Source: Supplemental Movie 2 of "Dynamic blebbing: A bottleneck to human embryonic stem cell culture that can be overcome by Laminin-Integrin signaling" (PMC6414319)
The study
The authors film human embryonic stem cells after they are dissociated and replated, study membrane blebbing and attachment to the dish, and compare them with other cell types.

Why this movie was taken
It belongs to a set of four comparing cell types after plating (human prostate cancer cells, mouse embryonic fibroblasts, mouse and human embryonic stem cells). From the order of the set, this one should be mouse embryonic fibroblasts; the caption gives only the number, and the printed frame interval would also fit the prostate cancer cells. The fibroblasts were detached with trypsin, resuspended in their medium and plated in a culture dish without drug treatment. Single-panel phase contrast, no fluorescent marker, 40x objective, in a BioStation IM incubator microscope. Frames are 1 min apart; the printed clock runs from 0h 00m 01s to 0h 09m 00s. Scale bar 10 µm.

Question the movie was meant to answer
How do the surface and shape of these cells behave after plating, do they form blebs, and do they attach to the dish?

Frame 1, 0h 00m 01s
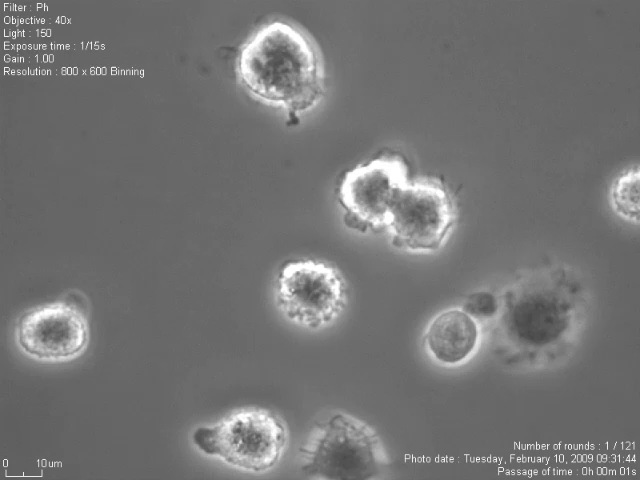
These are single adherent cells, probably mouse embryonic fibroblasts, just after trypsin cut their surface and matrix proteins and freed them from the dish. A detached cell loses its integrin anchorage, and cortical actomyosin tension pulls it into a sphere with its spare membrane folded. Where the cortex weakens or lets go of the membrane, internal pressure pushes out a bleb, which in other cells is typically retracted within a minute or two once actin and myosin reassemble beneath it. Reattachment works the other way: integrins engage adsorbed matrix proteins, and Arp2/3-driven actin pushes out thin lamellae. The movie asks which behaviour prevails after plating.

At this moment most cells are still round and thick, about 15 to 20 µm across, as their strong phase halos show. Their surfaces already differ: one isolated cell is knobbly all round, another carries a single dark bulge at one pole, and the touching pair bears small lobes and thin, ruffle-like edges. Two cells lack the bright halo: one has a broad, faint, granular margin and the other fine spikes, so they are probably flattening, though damage could also make the first look pale. The smooth, low-contrast sphere beside it may be a swollen, compromised cell. A single frame cannot separate cycling blebs from static bulges, or firm adhesion from settling.

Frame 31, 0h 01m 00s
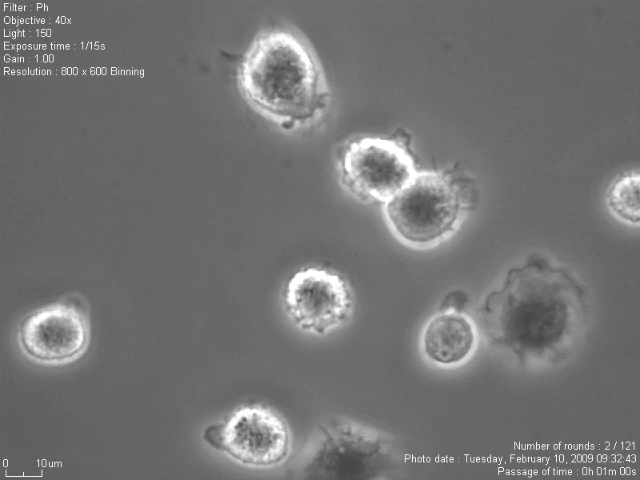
The cells are alive and remodelling their cortex within a minute, and two of them show early flattening. The lower cell of the touching pair has lost about a third of its brightest halo and its body has darkened, as expected when a round cell thins; it raises a thin, veil-like protrusion on its free side. The spiny cell at the bottom edge of the field has pushed its translucent skirt a few micrometres outward. Both fit actin-driven lamellae working over the dish, though adhesion itself is unseen.

The large pale cell has replaced its broken, granular margin with a continuous, wavy edge, probably a lamella folding upward, which weakens the earlier suggestion that it was damaged. The pair's upper cell stays bright; it has lost its dark side lobe, gained a thin, irregular fringe there and raised a small lobe elsewhere, so actin assembles in one place while another collapses.

Bulges behave differently. The pear-shaped cell's polar bulge has shortened, suggesting retraction, whereas the faint bulge on the leftmost cell barely changed. The smooth sphere's bulge has shifted around with it, so it probably belongs to that cell, which may have rolled and so be poorly anchored. One-minute sampling could miss a complete bleb cycle.

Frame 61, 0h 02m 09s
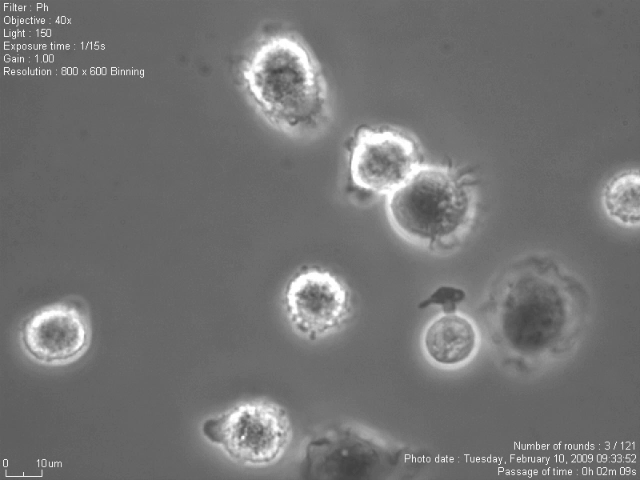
The cells keep reorganising their edges, and the activity looks more like ruffles and spikes than a population of round blebs, while flattening continues in a minority. The lower cell of the touching pair has lost most of its bright halo since the start and its body is darker, so it is probably thinning; its veil has given way to finger-like projections. The cell at the bottom edge has carried its skirt a few micrometres farther, with dark folds along it. The large pale cell has a wide translucent rim with curved folds inside it, as expected if a lamella is pressed out against the dish while ruffles form on top.

The round cells remodel without flattening. The pair's upper cell loses its outer lobe and raises dark ones on the opposite side. The oval cell's small round knob has been almost drawn in, a possible bleb retraction.

The pear-shaped cell's polar bulge persists on a broader base, so the retraction suggested earlier was not sustained. The smooth sphere's bulge is now a dense, angular, stalked structure about 12 µm wide, perhaps a folded protrusion or an attached fragment, but not a typical bleb. The isolated knobbly cell remains round, so spreading is uneven.

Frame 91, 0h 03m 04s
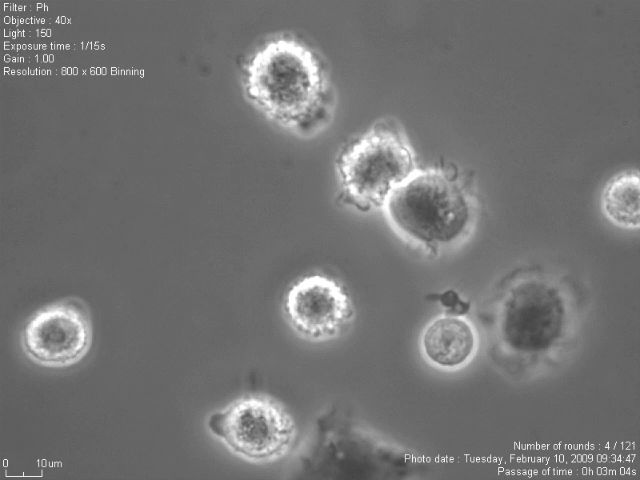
The cells keep relocating their protrusions around the cortex within a minute, and the pear-shaped cell starts a new one: a faint dark rod, only a few micrometres long, stands just beyond its upper flank, well away from the polar bulge. A slender, dark process of this kind is more likely actin-filled than a pressure-driven bleb. The bottom-edge cell raises a dark, upright fold beside it, probably a ruffle.

In the touching pair, the upper cell has lost its dark lobes on the free flank and pushed out a broad translucent lobe near its top, while its surface turns knobbly and a curled fold edges its lower side. The broad lobe could be a bleb or a lamella; the curled fold looks more like a ruffle. Its partner's fingers have become curled loops, and its low halo persists, supporting early flattening.

The oval cell has drawn in its lower end and gathered dark lobes there, perhaps as contractile cortex buckles the membrane. The pale cell's folded rim is fainter and more broken: its ruffles may have collapsed or left focus, and its margin has not clearly advanced.

The polar bulges on the pear-shaped and leftmost cells persist, unlike rapidly cycling blebs. The smooth sphere's appendage has become a rounded body with a thin tail, whether by remodelling or by a fragment turning.

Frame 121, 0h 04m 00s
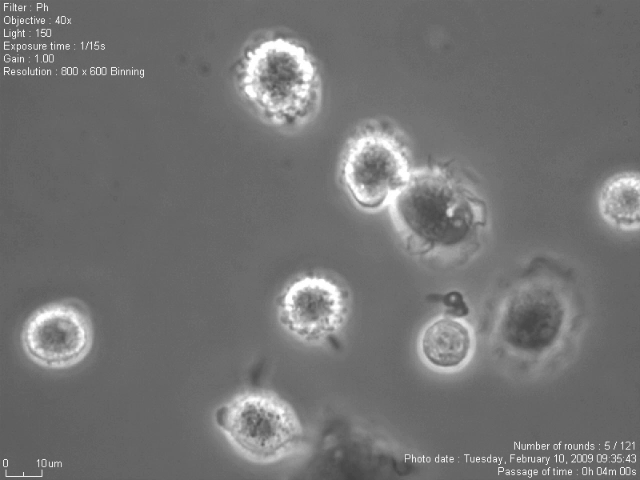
The lower cell of the touching pair is now the clearest case of spreading lying wholly in view. A broad translucent skirt reaches out on its free sides, carrying curved dark folds, around a dark, thinned body. Actin polymerisation is probably driving this lamella over the dish, with parts that fail to adhere folding back as ruffles. Round, refractile structures inside the cell near this edge could be macropinosomes formed by closing ruffles, or simply vacuoles.

The pear-shaped cell is changing shape too. Its slender dark rod has lengthened, its polar bulge has shrunk after minutes of persistence, slower than typical bleb retraction, and its body is drawn to a point on the side facing the bottom-edge cell. That neighbour's skirt now lies against this point, so the cells have probably made contact.

The pair's upper cell stays round but has replaced its upper lobe with a fine knobbly fringe and its curled lower folds with one smooth, crescent-edged cap. The cap could be a broad bleb, though a lamella seen edge-on is possible. The oval cell has resorbed its dark lobes, so these were transient. The pale cell has rebuilt a folded rim, making the previous fading look like turnover rather than failed spreading.

The leftmost cell changes little beyond a flatter bulge, and the isolated knobbly cell gains one dark, rod-like projection.

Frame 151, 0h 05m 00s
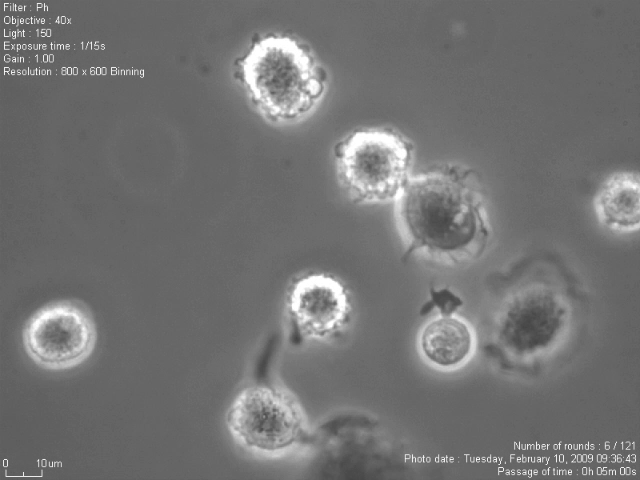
The pear-shaped cell is beginning to polarise while its round neighbours still throw out bleb-like bulges. Its dark rod has grown from about 5 to 12 µm within a minute at the same site, which points to active protrusion, probably actin-filled; carriage round by a rolling cell would have moved it. About a third of the cell's brightest halo has gone, its polar bulge is no longer visible, and a short strand on one flank joins it to the skirt of the bottom-edge cell, whose margin there is a curved, ruffled arc.

The oval cell has lost its translucent fringe and carries separate round lobes, including a bright spherical one on one flank; pressure lifting membrane off weak cortex would explain these, though a vacuole near the edge could mimic the bright one. In the touching pair, the upper cell's smooth cap has gone within a minute, compatible with bleb retraction, and small dark lobes sit elsewhere. Its partner keeps its skirt without clear outward gain, but the curved folds have become spikes and radial creases, so actin is reshaping the lamella faster than the cell spreads. The pale cell's folds now form a crest well outside the body.

The leftmost cell's old bulge is almost level with its surface. The isolated cell's rod lies on the opposite lower flank, by new protrusion or by the cell rolling, which would imply weak anchorage.

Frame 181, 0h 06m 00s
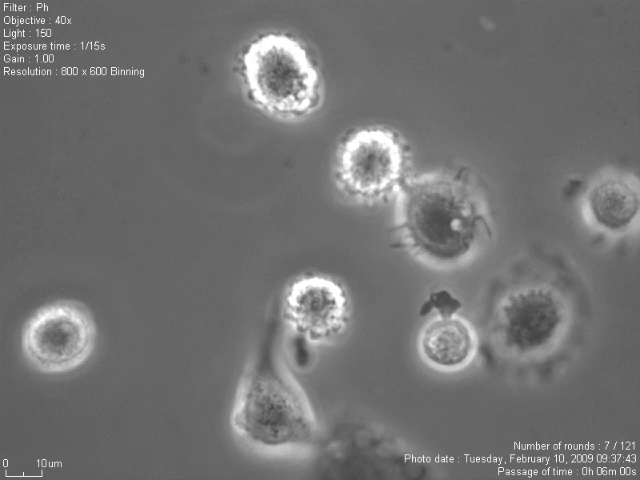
The pear-shaped cell has polarised within a minute, the strongest spreading-like shape change so far. Its dark rod has lengthened to roughly 20 µm and now merges with a tapering body that was nearly round, and its brightest halo has halved again. Actin probably extended the process, and a hold near its tip could let tension draw the body into a teardrop. The tip reaches the isolated cell and the opposite corner meets the bottom-edge cell, so the hold may be on neighbours as well as on the dish. The isolated cell's shorter rod also projects farther, but its body remains round.

The cell at the field edge has abruptly lost nearly all its bright halo and has dark patches beyond its body, suggesting early flattening; the round cells keep their halos, so a focus change alone would not explain it.

Elsewhere, turnover prevails. The oval cell's round lobes, including the bright one, have largely gone, as expected for retracted blebs. In the touching pair, the lower cell has withdrawn much of its lower skirt and now bears spikes on its flanks, so its spreading is reversible. The pale cell's crest has broken into ruffles, but these now ring much of its margin, so its lamella is active on most sides.

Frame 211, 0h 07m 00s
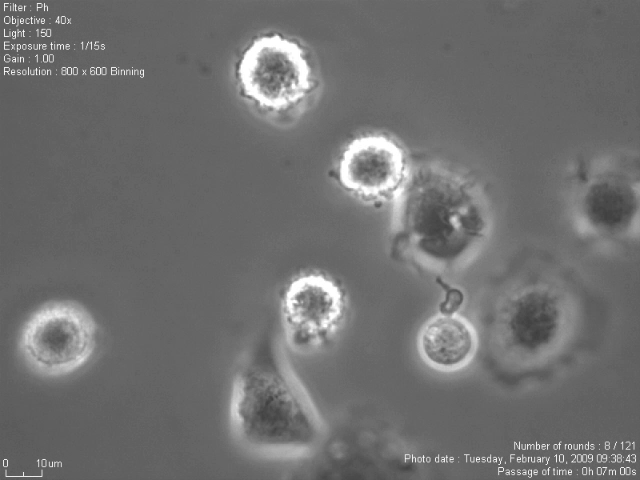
Attachment and flattening are advancing in some cells while others still cycle surface protrusions. The former pear-shaped cell is now nearly triangular and darker, with straight sides between well-defined corners. This is how a thin cell looks when contractile actomyosin pulls between a few anchored points, so adhesion is likelier than before. Focal adhesions cannot be seen, however, and two corners lie against neighbouring cells, which could supply some of the hold. Its long process has shortened and broadened into the apex, perhaps as the body was drawn into it. The cell at the field edge has darkened further, supporting flattening.

The pale cell has regained a continuous wavy margin on one side and pushed a broad dark lobe toward the field-edge cell, about 2 µm beyond its previous edge, so ruffle turnover now accompanies outward spreading. The leftmost cell's halo is dimming while its outline stays round, possibly the start of thinning.

The lower cell of the touching pair has become more angular, with a curled fold replacing the spikes on one flank; its neighbour stays round and has mostly lost its fringe, keeping small dark knobs.

The oval cell has rounded up and pushed out a translucent cap, either a bleb or a thin veil. The isolated cell's rod has collapsed into short lobes, so it was a transient protrusion that did not lead to spreading.

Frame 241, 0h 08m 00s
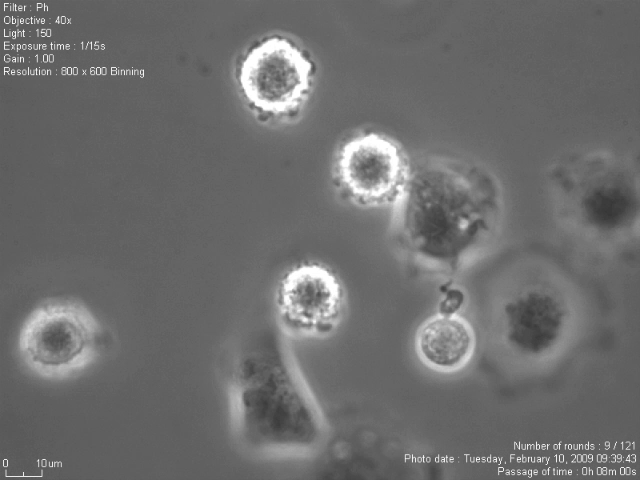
Spreading is now reaching more of the cells. The large pale cell has pushed out an unbroken, angular margin on all its visible sides, now about 18 to 20 µm from the centre of its body where it can be followed, so its lamella has advanced outward rather than merely turning over ruffles. The cell at the field edge carries a broad, ruffled translucent skirt around its dark body, so its earlier darkening was probably real flattening. The leftmost cell, whose halo was already fading, has lost about a third more of it and shows an angular pale margin with a small dark protrusion on one side, an early sign of spreading.

The lower cell of the touching pair has lost its curled fold and again extends a translucent skirt on its free side, so its withdrawal was temporary. The triangular cell's apex has faded and the halo along its adjoining flank has broken up, with a faint translucent patch beyond it, perhaps an emerging lamella. A focus shift away from the flattest cells contributes to their blur.

The round cells still cycle their surfaces: the oval cell's translucent cap has given way to small dark knobs, and the touching pair's upper cell has regained a knobbly fringe. The smooth sphere stays smooth, in keeping with an inactive or compromised cell.

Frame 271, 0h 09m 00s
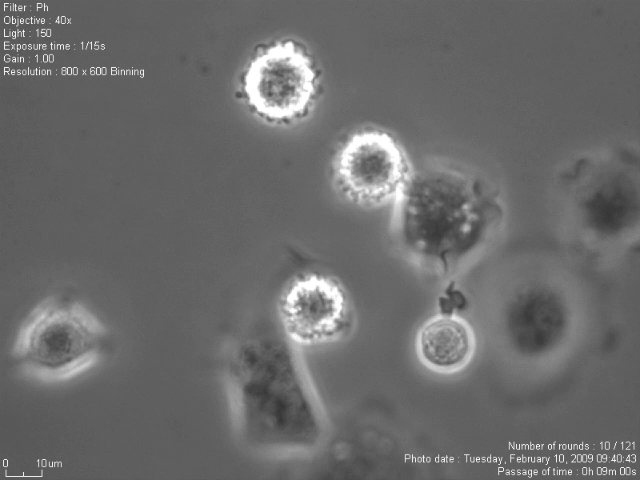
The leftmost cell now joins those changing shape. Its rounded margin has become lens-shaped, with two pointed ends joined by straighter edges, one at the site of the earlier dark protrusion, and about half of its remaining bright halo has gone. Opposing adhesions pulled by actomyosin would produce this form, supporting the suggested onset of spreading. The former triangular cell has broadened at its apex into a four-sided body, so a lamella is probably widening there while the other corners hold.

The pale cell keeps a complete ring-like margin, roughly 21 µm from the centre of its body. The flattest cells are now out of focus while the round ones stay sharp, so part of this last gain, and the fading of the folds, may be blur.

The lower cell of the touching pair keeps its skirt, drawn to a corner that points at the smooth sphere's appendage and nearly touches it, and shows more bright, round structures inside. These may be macropinosomes from ruffle closure, although flattening or the focus shift could reveal existing vacuoles.

The round cells retain short knobs and bright halos. A faint dark streak lies beyond the isolated cell, the one touching the four-sided cell; it could be that cell's first process or the tip of its neighbour's passing beneath it.

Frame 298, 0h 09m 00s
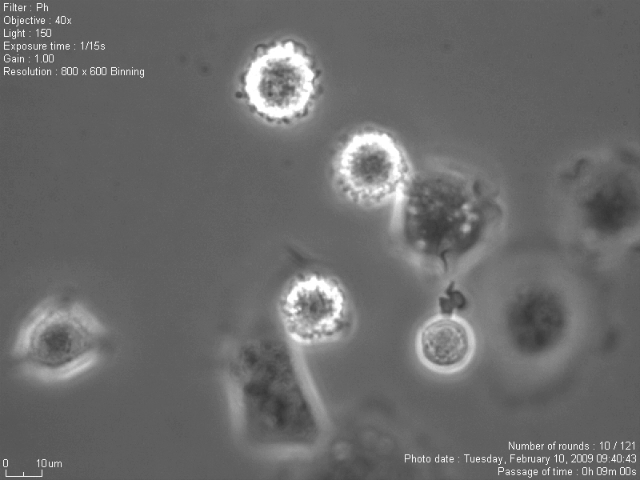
The cells show no change here, because the clock still reads 0h 09m 00s and every knob, fold and cell corner is where it was. This is the same moment repeated, so the stillness does not mean that ruffling or blebbing has stopped, and it adds no evidence for firm adhesion.

The state reached by nine minutes is therefore mixed. The pale cell and the field-edge cell have broad skirts around dark bodies; the four-sided cell, the lens-shaped leftmost cell and the skirted lower cell of the touching pair have the low halos and drawn-out edges expected of cells gaining anchorage and flattening. The isolated cell, the upper cell of the pair and the oval cell remain round, bright and knobbly, probably because cortical tension still outweighs adhesion. The streak beyond the isolated cell stays unexplained, since an identical moment cannot show whether it is growing.

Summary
Trypsin-detached cells, probably mouse embryonic fibroblasts, are held round by cortical actomyosin tension until actin-driven protrusions and integrin adhesion allow flattening. The contest was visible here as shape change; the molecules were not. At 0h 00m most cells were round and refractile, with lobes, ruffles or polar bulges; the pale cell and the bottom-edge cell already had low halos. The bottom-edge cell widened its skirt and the lower cell of the touching pair lost most of its bright halo by 2 min; that lower cell spread a skirt at 4 min, partly withdrew it by 6 min and extended it again by 8 min. The pale cell first only rebuilt its folded rim, then moved its margin outward from about 5 min, to roughly 18 to 20 µm from its centre at 8 min. The pear-shaped cell started a rod at 3 min, lengthened it to about 20 µm by 6 min as it thinned, and became triangular at 7 min and four-sided at 9 min. The field-edge cell lost its halo abruptly at 6 min; the leftmost cell dimmed gradually from 6 min and became lens-shaped at 9 min. The oval cell, isolated cell and upper cell of the pair stayed round and knobbly.

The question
The movie answers this partly. Surfaces were highly active, mainly with ruffles, folds, spikes and short knobs. Some rounded lobes were bleb-like, notably on the oval cell at 5 min, and largely gone at 6 min. Blebs elsewhere expand in 10 to 30 s and retract in 1 to 2 min (PMC4632591), so one-minute sampling cannot establish cycles. Sustained blebbing of the whole population was not seen; by contrast, most cells in Movie 4 of the set carry clusters of large round lobes. Several cells probably attached: the four-sided, field-edge and lens-shaped cells lost their halos and gained corners or skirts while the round cells stayed bright, and the pale cell widened. A late focus shift blurs the flattest cells but cannot explain these differences. Adhesions were not visible, and the clip covers only 10 of 121 rounds. The cell type is inferred.

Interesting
1. Neighbouring cells began flattening at different times, from before the movie to about 6 min, some within a minute and the leftmost over several. Recovery of surface integrins after trypsin may vary between cells. Fairly sure of the pattern, unsure of the cause; compare integrin staining with spreading onset, or detach without trypsin.

2. Spreading took two forms: the pale cell advanced on all sides, whereas the four-sided and lens-shaped cells pulled out a few corners. Isotropic and anisotropic modes also coexist in other fibroblast-like cells (PMC6310885). The four-sided cell's rod reached a neighbour and persisted, while the isolated cell's rod collapsed, so a protrusion may commit a cell to polarised spreading only if its tip gains a hold, on the dish or on a neighbour. Moderately sure of the sequence, unsure of adhesion; image LifeAct and paxillin by TIRF in sparse and dense cultures.

3. Bright round structures became more numerous in the ruffling lower cell of the pair (4 to 9 min). Closing ruffles form macropinosomes in stimulated mouse embryonic fibroblasts (PMC4689489) and could do so here, taking up spare membrane. Low confidence, since thinning and the late focus shift could reveal existing vacuoles; test with fluorescent dextran uptake and EIPA.

